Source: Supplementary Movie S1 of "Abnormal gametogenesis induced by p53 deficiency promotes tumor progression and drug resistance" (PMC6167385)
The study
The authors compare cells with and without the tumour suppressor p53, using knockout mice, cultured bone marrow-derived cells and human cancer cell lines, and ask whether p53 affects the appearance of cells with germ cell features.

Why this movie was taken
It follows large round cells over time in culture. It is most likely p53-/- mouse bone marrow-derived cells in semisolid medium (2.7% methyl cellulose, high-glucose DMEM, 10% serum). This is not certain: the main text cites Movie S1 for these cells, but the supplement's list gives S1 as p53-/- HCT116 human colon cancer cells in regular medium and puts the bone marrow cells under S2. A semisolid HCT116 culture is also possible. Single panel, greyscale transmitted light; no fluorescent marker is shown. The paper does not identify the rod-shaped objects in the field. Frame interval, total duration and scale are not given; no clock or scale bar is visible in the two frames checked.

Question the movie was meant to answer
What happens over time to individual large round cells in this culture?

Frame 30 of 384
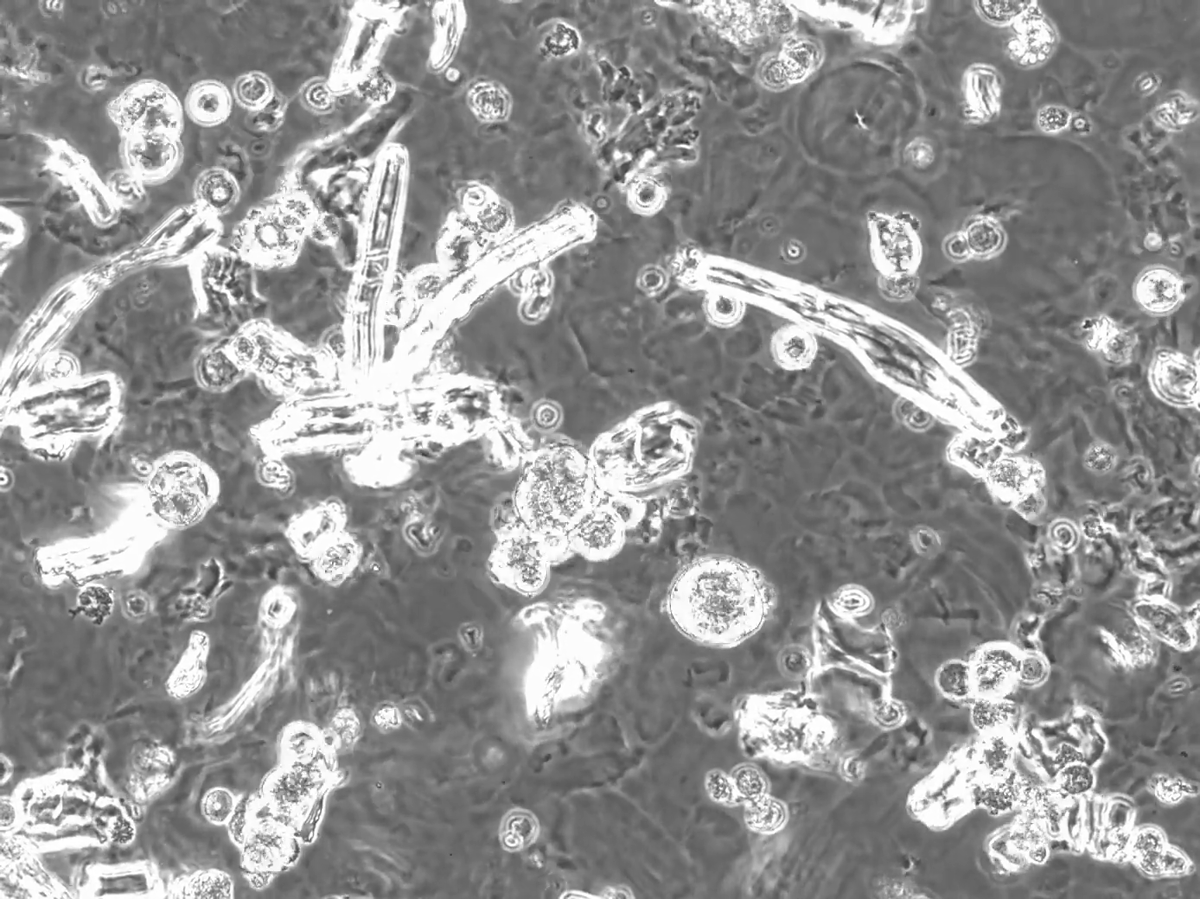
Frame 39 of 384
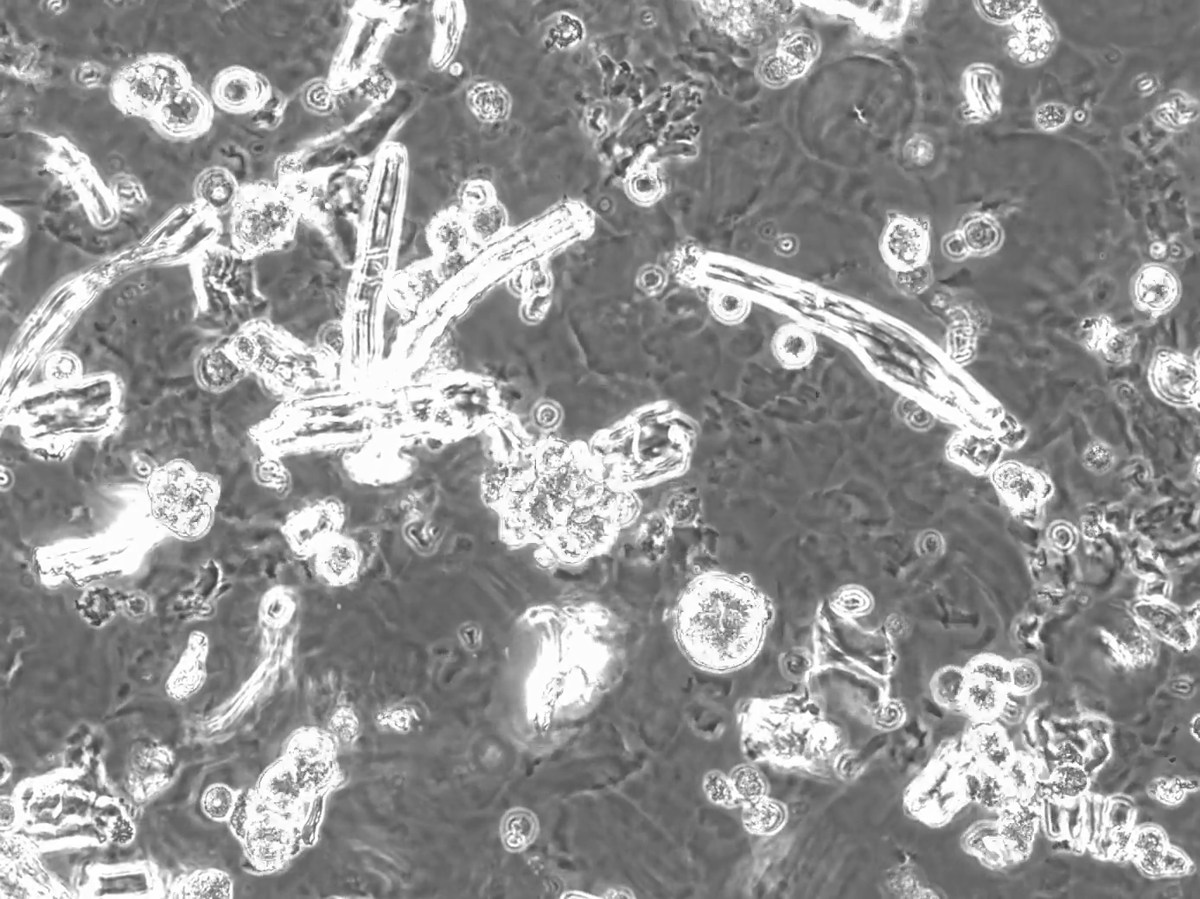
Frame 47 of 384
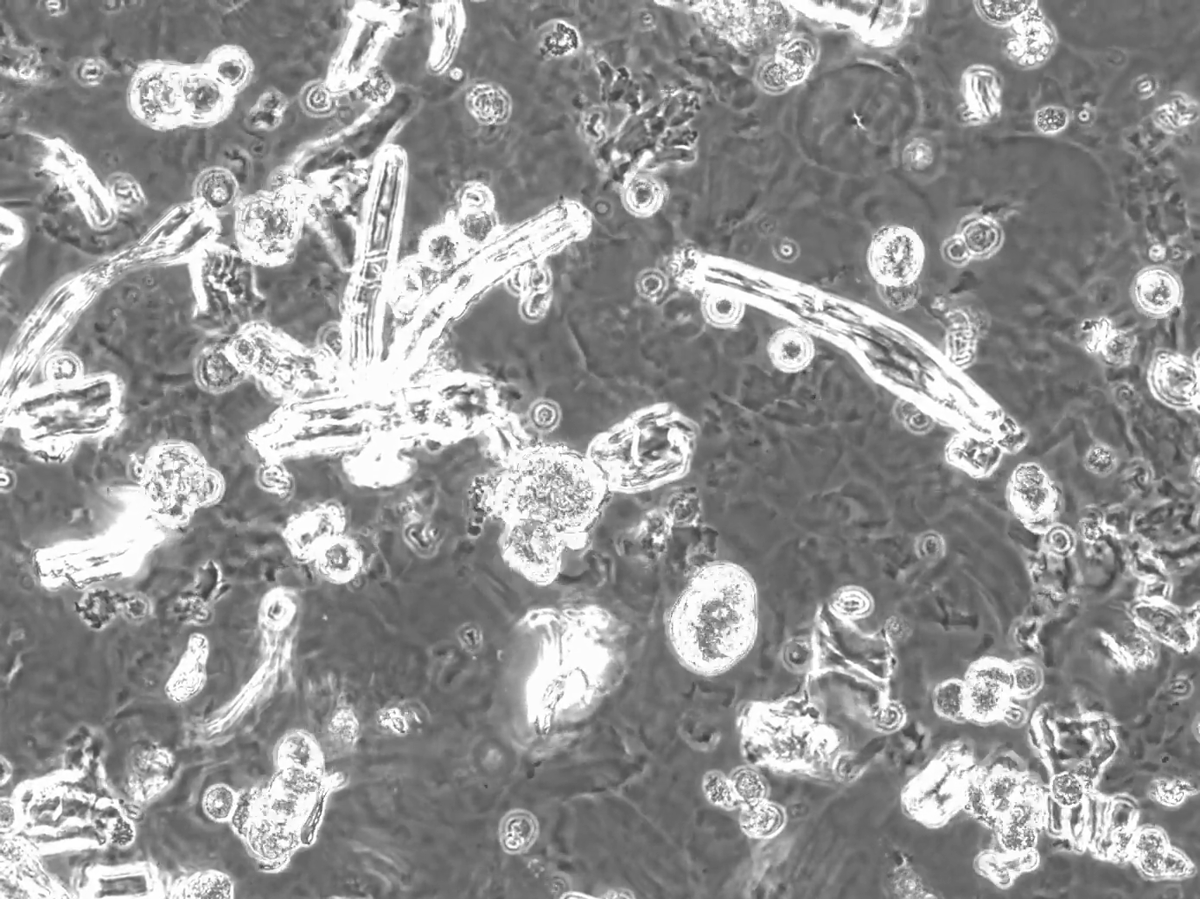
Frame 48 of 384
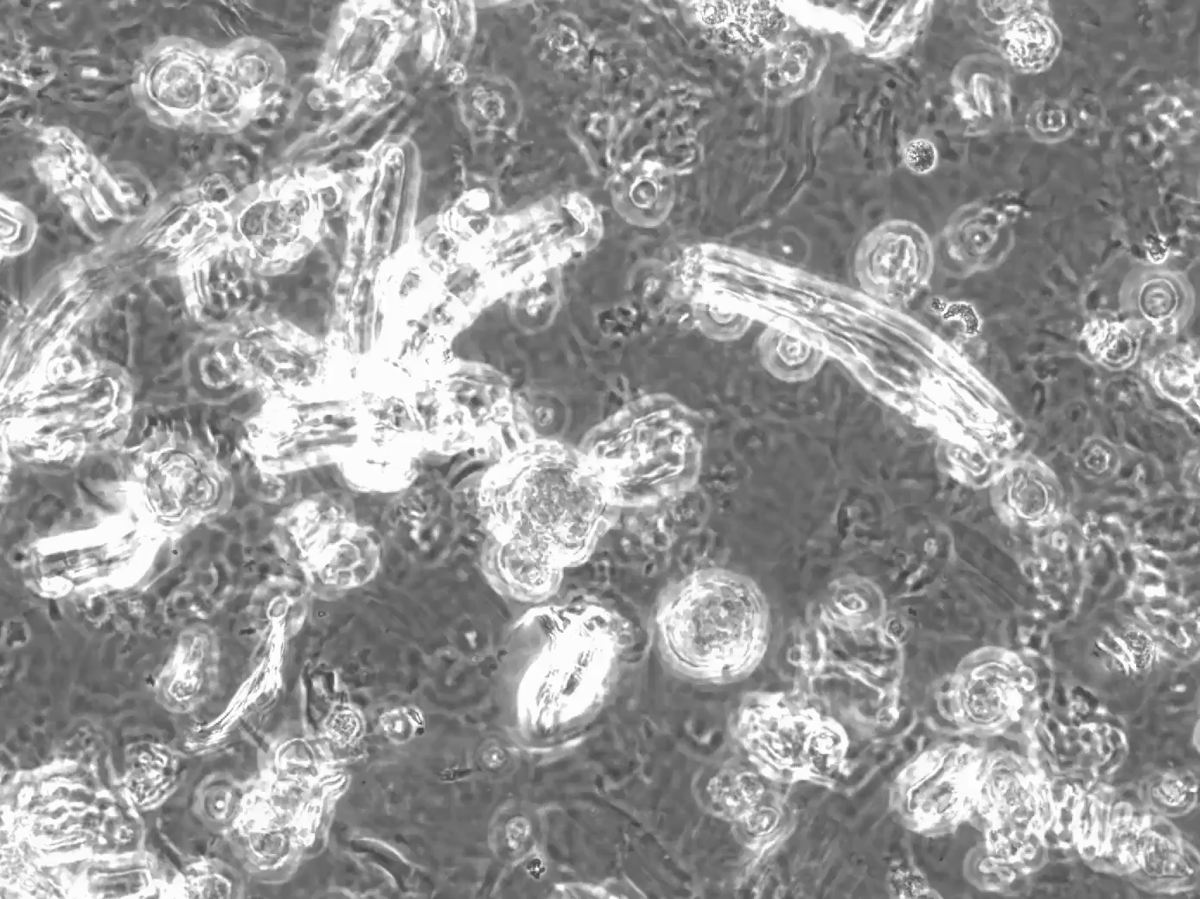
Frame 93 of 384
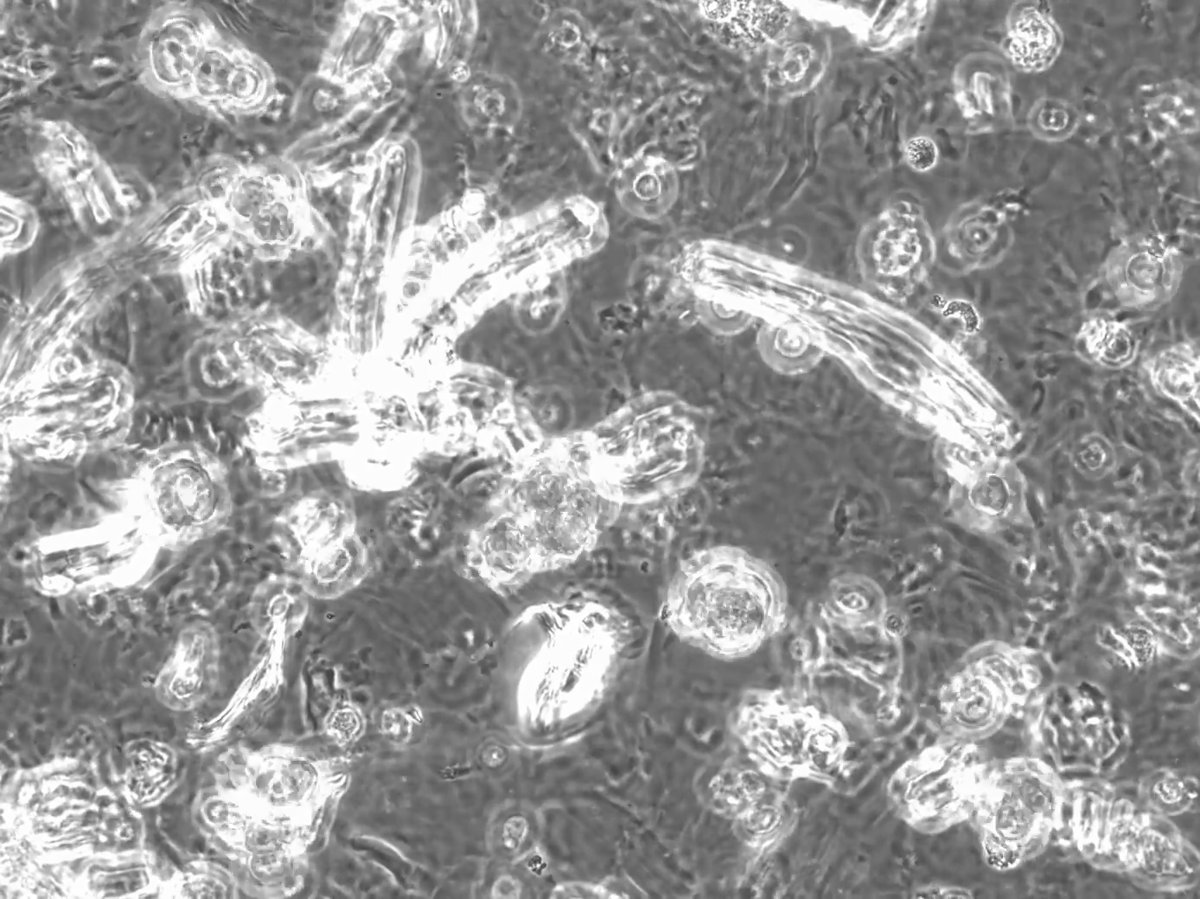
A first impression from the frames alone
A beaded arm with a rounded tip is thrown out and fully withdrawn, raising a megakaryocyte-like reading. Seen, per notes: a bordered bulge at 67 becomes a string of small knobs carrying a rounded tip far beyond the body at 68-69, and is gone by 70. A second narrow beaded arm appears and retracts near the end (362-384). Known: marrow contains megakaryocytes, large polyploid round cells that extend beaded proplatelet processes, and dying cells can also make beaded protrusions. Inference: if this is marrow, a megakaryocyte is an ordinary explanation for a very large granular cell that the notes did not consider. The full retraction and the later multi-unit form fit it less well. A chain of adherent cells or a pearling membrane tether are alternatives.

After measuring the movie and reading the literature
Brief "beaded arm" fits units shuffling in cluster
A large round body briefly pushes out a short, knobbly arm with a wide rounded tip and takes it back within about three frames; later in the movie the same body pushes out other rounded units and takes most of them back, so a shifting cluster, or one giant blebbing cell, fits better than a platelet-making megakaryocyte, but no label settles which.

What could not be tested comes first. There is no nuclear, membrane, CD41 or tubulin label, no scale and no clock, so neither cell identity nor mechanism is shown. An area-conservation test did not support a unit leaving the body: the total outline grew at 68-69, and the core at 69 matched the whole body at 60-64.

The arm itself is real, once, in one body. A smooth round body gains a bordered bulge at frame 67, carries a knobbly neck and rounded tip at 68-69, and has absorbed it at 70, when it is stretched the same way. Solidity falls from 0.95 to 0.87 and recovers; length rises from 157 to 198 px and returns to 164. Registration shifts are at most 1 px, and the focus changes lie at 47/48 and 176/177.

The megakaryocyte reading does not follow. Proplatelets are 2-3 um wide; the broader protrusions seen in marrow lack bulges and are not typical in culture. This arm is short and its tip is nearly half the body's width, a ratio that needs no scale. By matching captions to files, this movie may be HCT116 rather than marrow, though main-text numbering disagrees.

The rest of the movie offers a plainer account. Of five rounded outpushings that I inspected in this body, four return: 67-70, 149-153, 229-243 and the right-hand unit at 375-381; the lower-left unit is still out at the end. The clearest, 229-243, is in focus: a round unit emerges, hangs by a narrow contact at 236 and sinks back. Three of three other sampled clusters show rows of rounded balls, whose return I did not follow. I therefore favour units shifting in a cluster, at about 65%.

Several results go against it. The 236 unit never became a separate object, and lobe counts had a median of one in four of five windows. The outline is smooth at frames 20-66. A narrow beaded finger at 308-310 looks like blebbing. One giant blebbing cell stays at about 25%.

The paper reports large cells becoming spheres and offspring, with lobed bodies as stills, but the passages and figures viewed show no arm or returning unit. The Supplementary Fig. S1 image was not opened. The nearest outside paper opened is PMC6211653. What remains new is small: outpushing from this one body is often reversible.

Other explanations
1. One giant, perhaps multinucleate cell making large blebs or a lobopod (about 25%). For: smooth single outline at 20-66, no full separation at 236, small neck knobs, fast return, blebs and a beaded finger at 308-310. Against: later units with their own granular centres and sharp round borders.
2. Megakaryocyte with a proplatelet (about 4%). For: large granular body, reversible process; protrusion and retraction are known. Against: proplatelets are 2-3 um wide; in vivo large protrusions are 4-10 um, lack bulges and are not typical in vitro. Here the arm is short, the tip is nearly half the body's width, and the body later has several lobes. A ratio only, since no scale is given; CD41 and tubulin untested. The sample may not be marrow: file S3 shows adherent cells and matches the supplement's S1 text, file S2 has two large cells among many small ones and matches its marrow text, leaving p53-/- HCT116 in semisolid medium for this file. That is inference by elimination, and main-text numbering disagrees.
3. Pearled membrane tether (about 3%). Against: the arm is very thick.
4. Passing outside cell or debris overlap (about 3%). Against: no such cell at 66 or 70, and the tip starts as a bulge of the outline at 67. For: the tip touches granular debris, which may have helped hold it.

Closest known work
Opened: PMC6167385 (source): same movie, large cells becoming lobed structures and spheres; mentions reversible switching of round and multinuclear cells but, in what I read, not an arm or units leaving and returning. PMC6211653 (passages), nearest outside paper opened and the direct comparison for the first reader's idea: megakaryocyte proplatelets 2-3 um with bulges, and large protrusions 4-10 um without, both reversible; differs in width, form and single-cell body. Not opened, abstract openings only: PMC6553492, PMC5177773, PMC4089188 (giant cancer cells likened to cleavage or budding), PMC8982894 (contractile mouse blastomeres). Three searches for cells leaving and rejoining clusters returned nothing close, which is a thin search. What is left as new: only that outpushing of rounded units from this one body is often reversible (4 of 5).

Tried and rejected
Fixed-threshold segmentation merged body and debris; discarded. Lobe counting gave medians of 1 in four of five windows and 3 in the fifth; it undercounts lobes visible by eye but is reported as evidence against. Object counting did not find two objects at 236; frames with two or more objects were 181-182, 354 and 360-365, not checked for what the second object is. Area conservation failed. The arm detector found 68-69 cleanly, but its hits at 149-176 lie at about (670,550), away from the unit seen by eye at the lower edge in 149-153, so it missed that unit and is not used to count events; in the focused block it did flag 236 (1816 px2, inscribed radius 20 px), a positive control, but it also flagged many other frames. Diameter estimates of isolated cells at frame 68 and of the 236 unit failed and are not used, so "cell-sized" is by eye. Small-object medians of 38 px (main), 30 (S2) and 34 (S3) vary with focus and clipping and do not identify the cell type.

